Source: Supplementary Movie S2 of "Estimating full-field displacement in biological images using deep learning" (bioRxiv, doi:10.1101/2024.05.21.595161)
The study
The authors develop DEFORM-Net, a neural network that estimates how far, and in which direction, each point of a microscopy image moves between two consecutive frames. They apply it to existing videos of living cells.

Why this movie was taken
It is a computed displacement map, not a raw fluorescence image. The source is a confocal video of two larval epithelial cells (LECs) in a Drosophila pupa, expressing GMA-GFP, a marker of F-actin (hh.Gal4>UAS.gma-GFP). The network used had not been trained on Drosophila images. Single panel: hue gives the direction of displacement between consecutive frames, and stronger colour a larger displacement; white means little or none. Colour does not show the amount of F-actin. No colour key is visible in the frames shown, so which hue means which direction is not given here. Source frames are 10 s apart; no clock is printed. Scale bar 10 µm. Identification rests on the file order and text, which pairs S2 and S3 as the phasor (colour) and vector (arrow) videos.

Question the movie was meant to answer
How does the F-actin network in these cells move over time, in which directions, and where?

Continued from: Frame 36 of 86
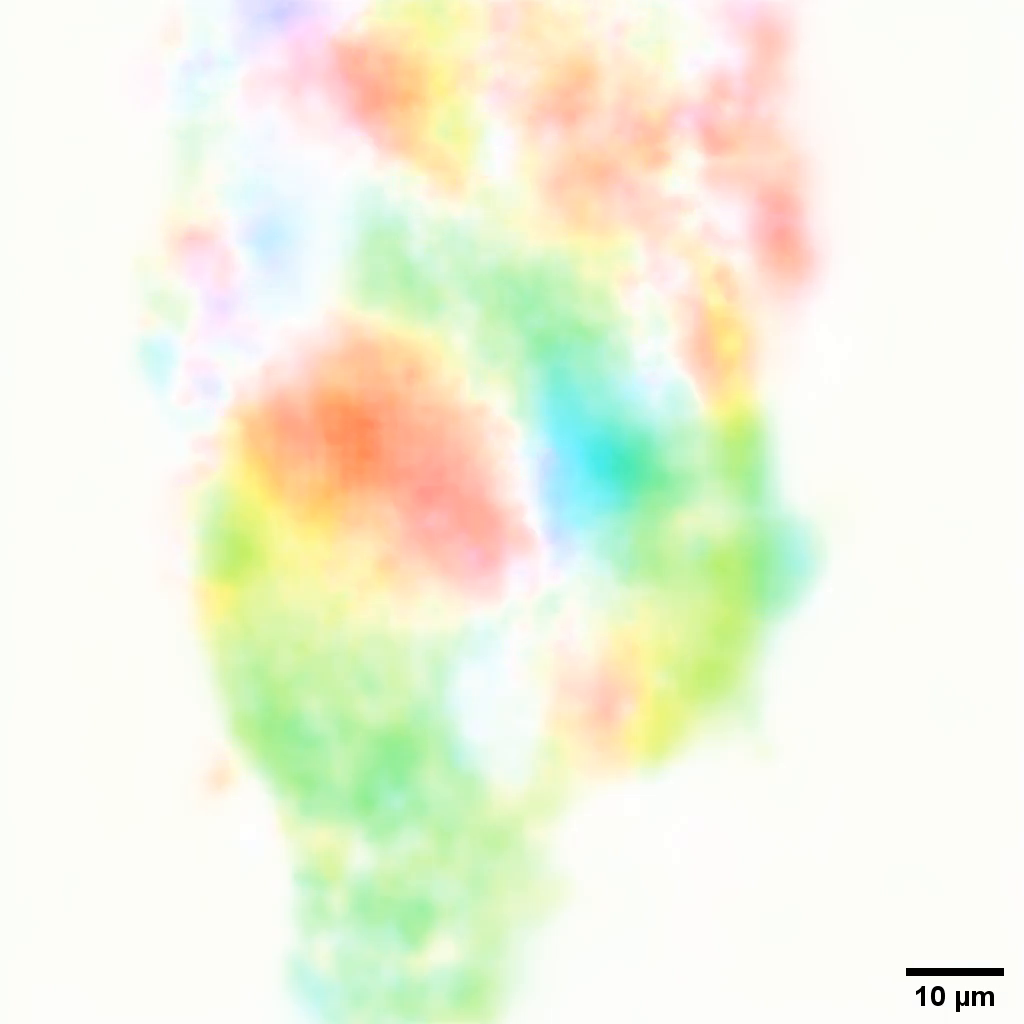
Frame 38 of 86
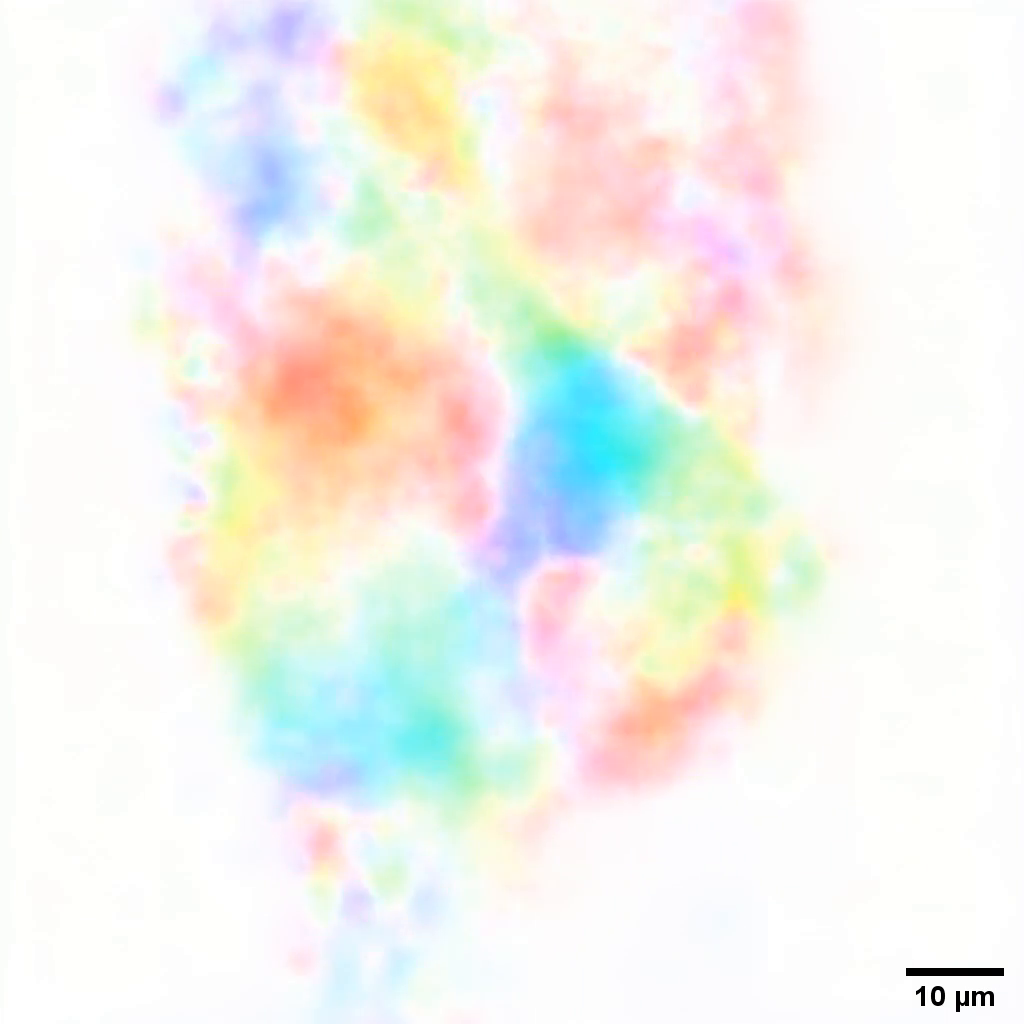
The neighbour's pulse is still drawing in actin: its upper flow lengthens to roughly 22 µm over 20 s, while its lower end develops a stronger opposing flow. They meet along an edge that sharpens in the last 10 s, with directions fanning inward around it, as expected if myosin II is drawing the network into one focus. Actin is leaving the neighbour's former upper focus as it does so.

The first cell's main flow pales and retreats about 6 µm toward its upper end, following the converging line, and a weak opposing flow persists beyond it near the outer margin. The travelling front is therefore fading rather than gone. In mid-cell actin is parting, because a downward flow grows below it. The cortex there probably stretches, or the old network disperses, between the upper front and a lower end now moving the opposite way.

The tail's shared motion and the tint of the surroundings vanish within 10 s, but the neighbour's outer margin keeps moving inward throughout. The brief step in the tail fits tissue or sample movement; the lasting inward movement of the margin fits the neighbour's own contraction better.

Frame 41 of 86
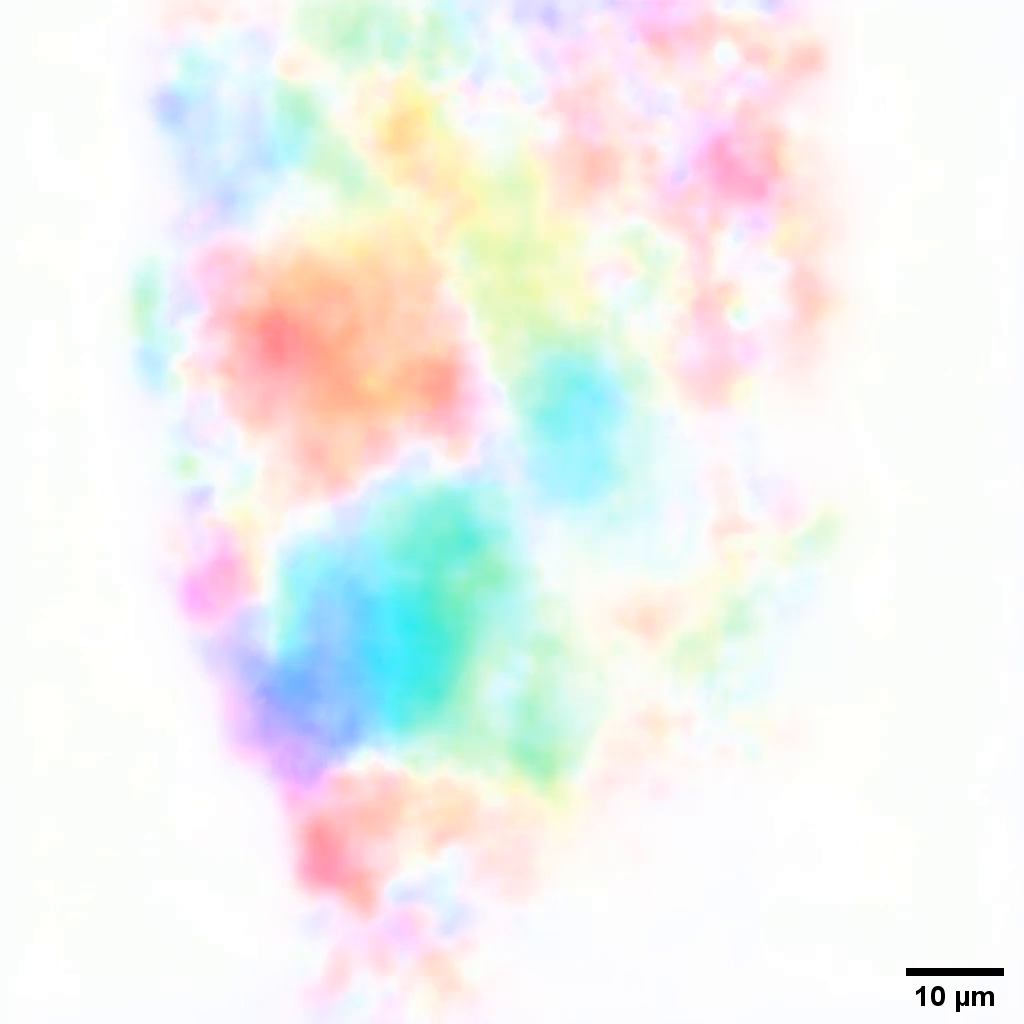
The neighbour's inflow dies away while the first cell's network speeds up again. In the neighbour, the opposing lower flow pales first, within 10 s; the upper flow then shrinks from about 25 to 15 µm and fades. Its actin focus is nonetheless at its brightest in the paired video, so this is the end of gathering rather than dispersal. Losing one side before the other suggests uneven loss of myosin II pull or of network connection.

In the first cell, the upper flow recovers, so its earlier paling was not the end. The lower, downward flow strengthens throughout and its upper edge advances roughly 7–9 µm, while an opposing flow grows below, reaching roughly 25 µm across. Actin converges between these two, so a new focus is forming at this cell's lower end, about 200 s after the previous one arose there. Mid-cell actin parts, and that cortex is probably being stretched lengthwise.

In the last 10 s, the lower flow reaches toward the lower seam but stays within the first cell, because the junction there bows toward the neighbour. It is not evidence that adhesions drag the neighbour's actin along.

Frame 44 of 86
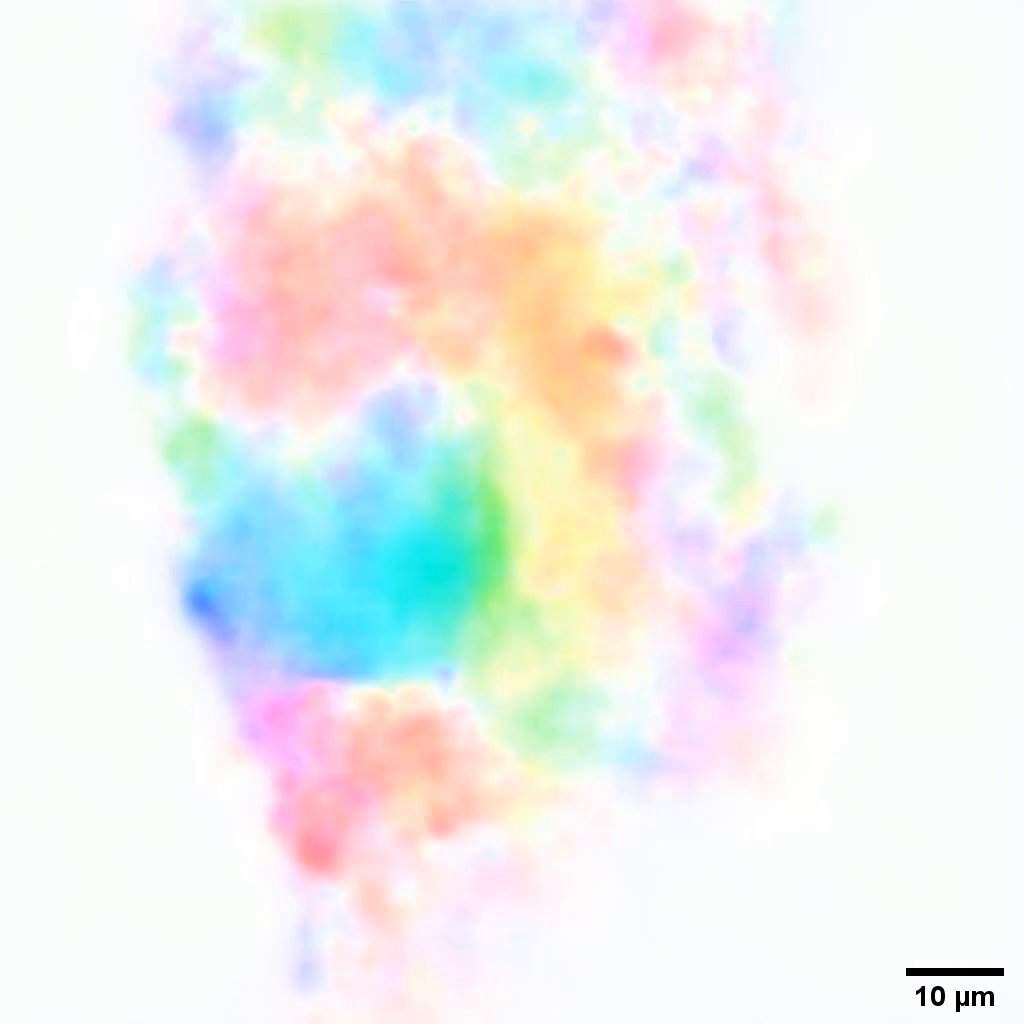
The neighbour's network has now reversed, moving toward its upper end. Its last downward flow pales within 10 s, and over the next 20 s actin there moves nearly the opposite way, forming a strip about 45 µm long. Recoil may contribute in the upper part, but the lower part does not reverse. As after the earlier pulse, actin is probably being pulled from the finished lower focus toward the upper end.

The first cell's pattern is travelling. The parting line above its downward flow and the converging line below it both shift about 8 µm toward the upper end in 30 s, close to the earlier speed and faster than the actin moves. Probably myosin II recruitment moves along the cortex. An opposing flow also appears beyond the upper end, mostly in the cells across the upper junction.

The cells' upper flows rejoin into an arch, while a sharp mismatch returns beside the mid-seam. It lies about 4 µm inside the first cell, so the actin along the junction moves with the neighbour. Coupling again looks local, and the first cell's own cortex takes up the difference.

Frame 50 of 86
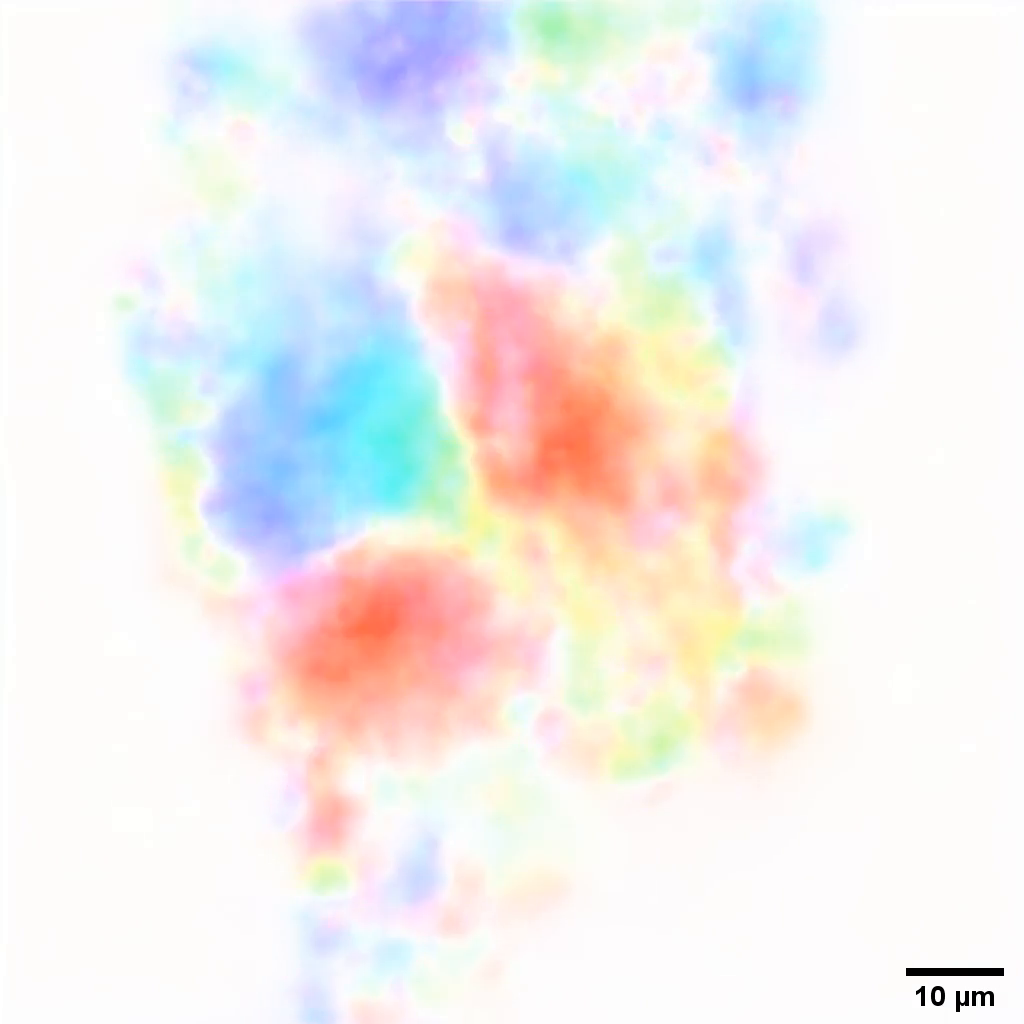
The two cells now run separate, travelling flows, and the arch joining them breaks. In the first cell, the upper flow fades over about 40 s, and actin there then drifts weakly with the mid-cell flow. That flow pales, while the one below strengthens, mostly in the last 20–30 s. Their converging line shifts about 15 µm toward the upper end in 60 s (roughly 0.25 µm/s), so a contraction front, probably rich in myosin II, is still moving along the cortex. In the paired video, F-actin is dense just behind it.

The neighbour's strip does not keep moving as a unit: its upper part strengthens over about 30 s, then eases as its peak shifts some 10 µm downward. A downward flow follows its retreating upper edge, and actin converges where they meet, at a new focus near the upper end. Both networks therefore converge, with the two fronts travelling opposite ways.

Between them, near-opposite motion sharpens along almost 30 µm. By the end this border lies some 6–8 µm inside the first cell, while actin at the junction moves with the neighbour. The first cell's cortex is probably sheared there, rather than the junction itself.

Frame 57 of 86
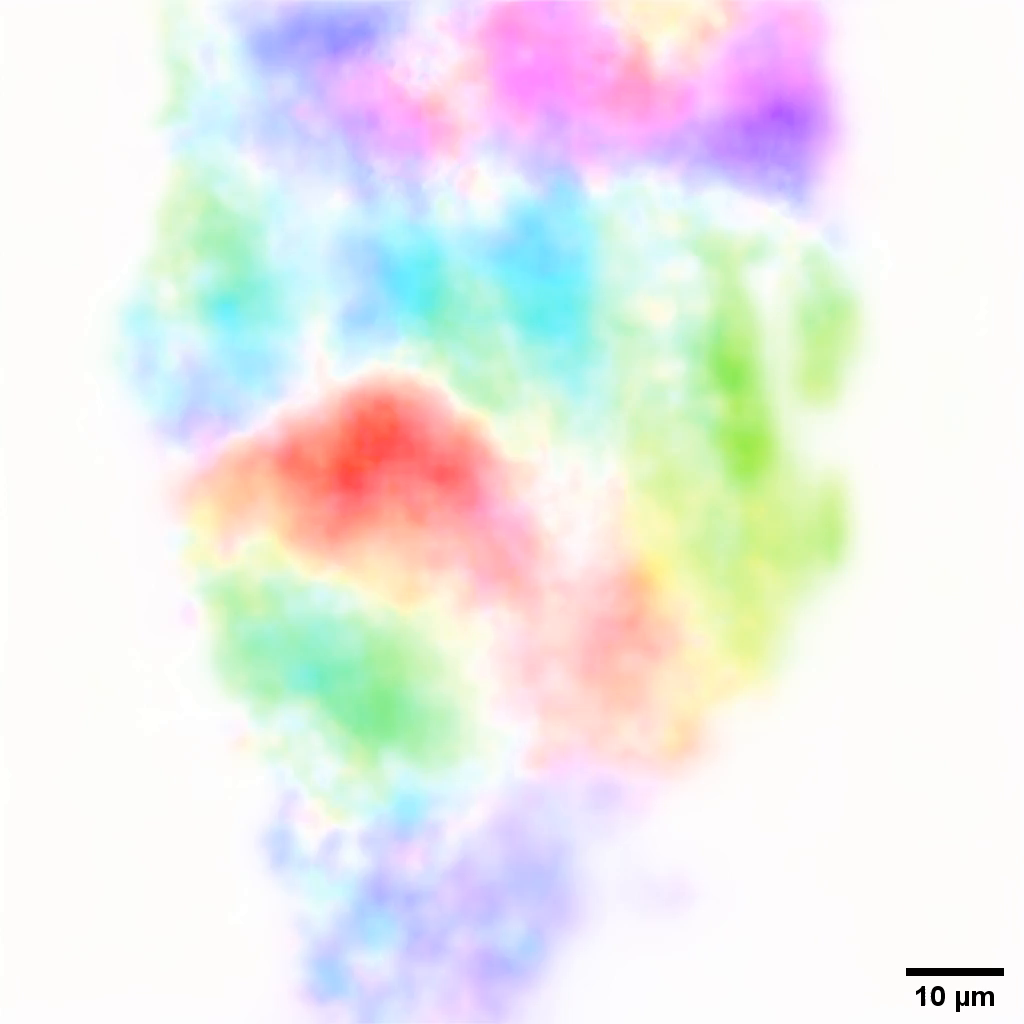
The two LECs come into step: their separate, travelling flows join into one pattern spanning both cells. In the first cell, the lower flow strengthens at once, and its turning line moves about 15 µm toward the upper end in 70 s, again near 0.2 µm/s. The neighbour's strong flow fades within 30 s, and its upper opposing flow spreads down behind it. By 50–60 s, matching upper flows form a domain about 45 µm wide, and the lower flow also crosses the seam. The shear I proposed there was therefore transient; probably adhesions transmit tension between the cortices, though coincident myosin II pulses could look alike.

In the last 10 s, actin along the neighbour's outer side moves together over nearly 50 µm, while a recent opposing flow at the first cell's lower end expands to about 25 µm. Neighbouring regions change too, but in different directions with blank surroundings, so simple drift is unlikely. A brief tissue-wide deformation or focus change remains possible; one step cannot establish a new pulse.

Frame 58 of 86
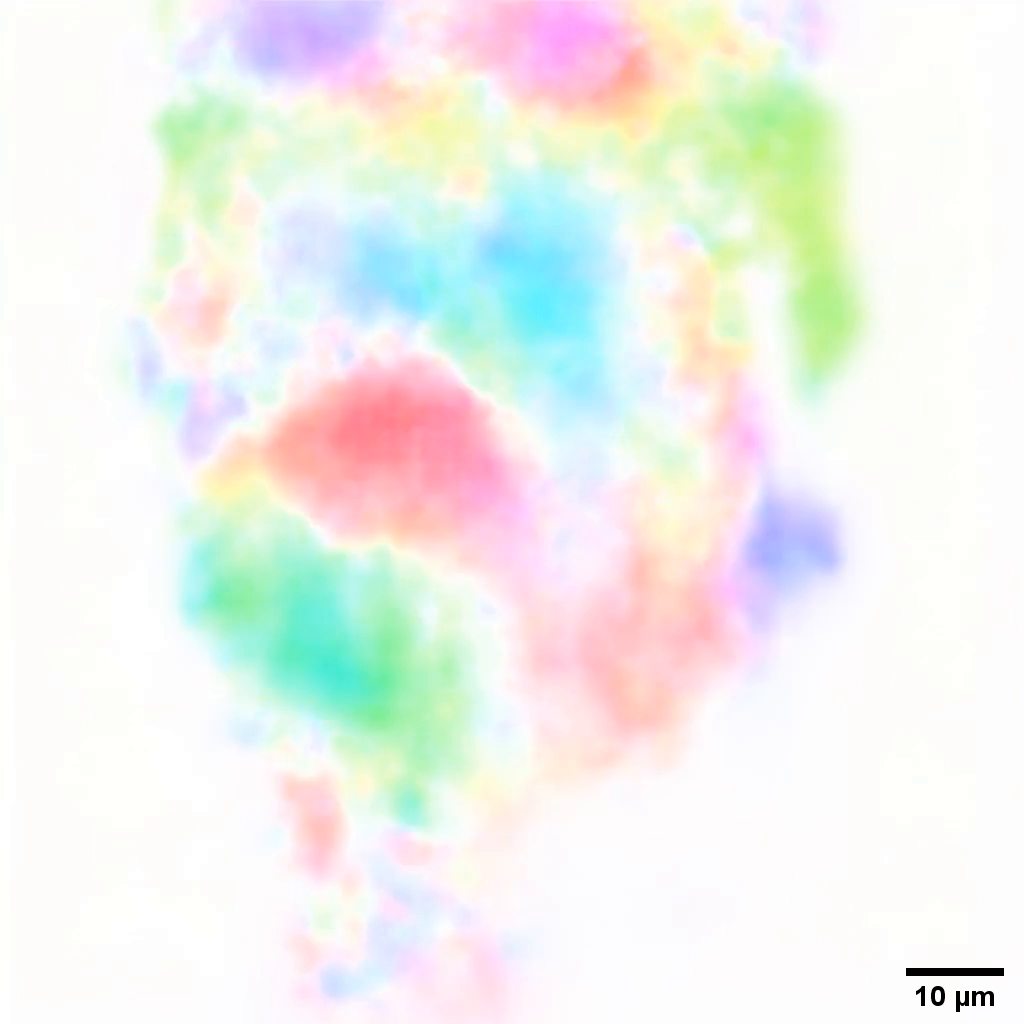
The two LECs keep their shared flow pattern, while the sudden movement along the neighbour's outer side proves short-lived. Within 10 s, the inner part of that nearly 50 µm band gives way to weak motion in other directions, and a patch about 10 µm across at the outer lower margin moves nearly the opposite way. The tail also loses its common direction. Such brief, scattered changes fit the deformation or focus change I suggested better than a new myosin II pulse, although local elastic rebound could contribute.

The flow pair inside the cells outlasts this disturbance. The upper domain still spans both cortices, and the lower flow broadens on the neighbour's side of the seam. In the first cell, the downward lower-end flow strengthens and reaches roughly 30 µm, and actin parts from the flow above along a border that shifts about 6 µm upward. The downward flow begins to converge near the cell's lower end. That growth is therefore probably genuine cortical activity, driven by actomyosin within the cell.

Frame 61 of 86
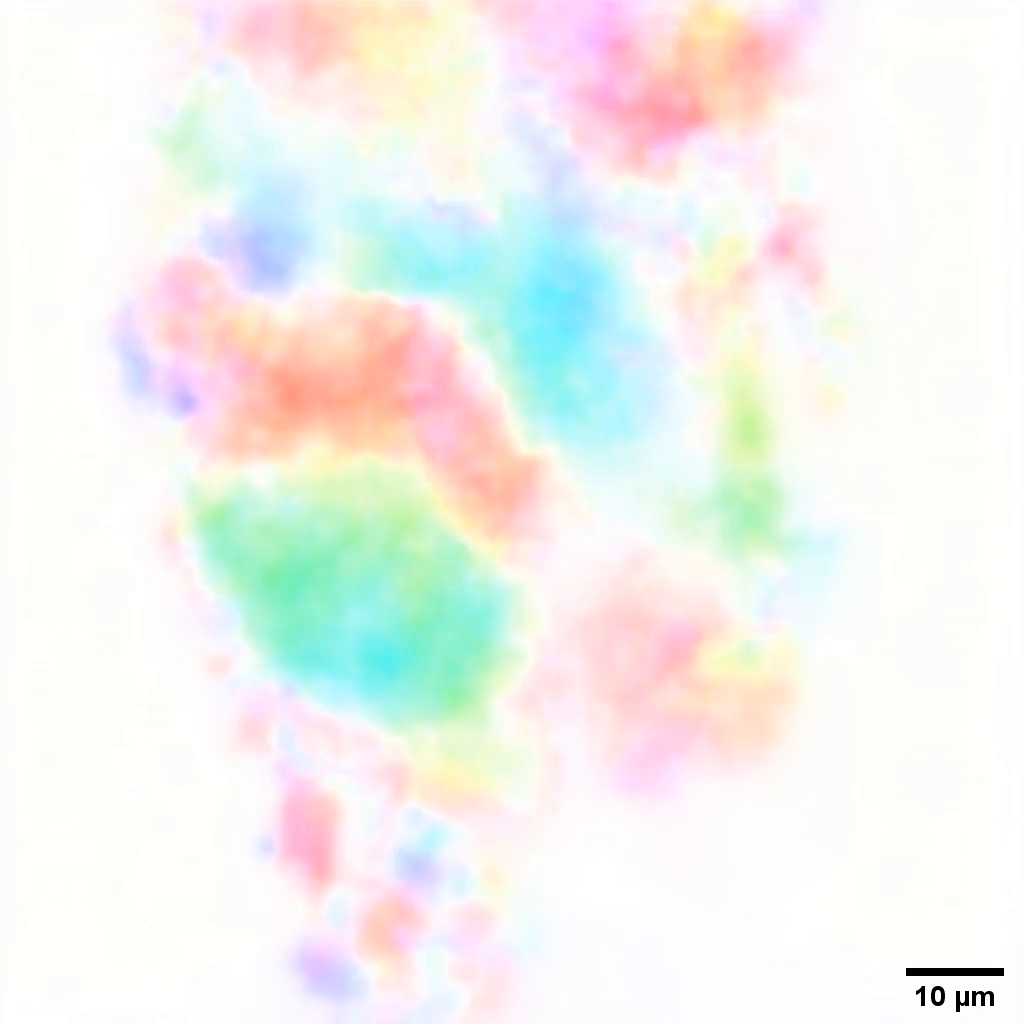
The two LECs are losing their shared pattern: the first cell's pulse travels on while the neighbour's lower flow pales. In the first cell, the mid-cell flow narrows into an arch and turns slightly. Its upper border, where actin converges, moves about 6 µm toward the upper end in 30 s (0.2 µm/s); its lower border, where actin parts, moves about 4–8 µm, most beside the seam. Only the upper one marks the travelling contraction front, probably with myosin II recruited ahead of it. The opposing, downward lower-end flow broadens behind and runs toward a newly converging lower end.

The upper flows stay joined across the upper seam, but the lower link breaks, and opposing motion sharpens over roughly 20 µm between the arch and the neighbour's upper flow. Coupling is again partial and transient.

About 10 s in, actin along the neighbour's outer side lurches over some 50 µm, its upper part by about half a micrometre and nearly opposite to its previous step, then almost stops within 10 s. The tail and upper cells barely share that step and the main flows continue, so local tissue movement or a focus change fits better than whole-sample drift or a new pulse.

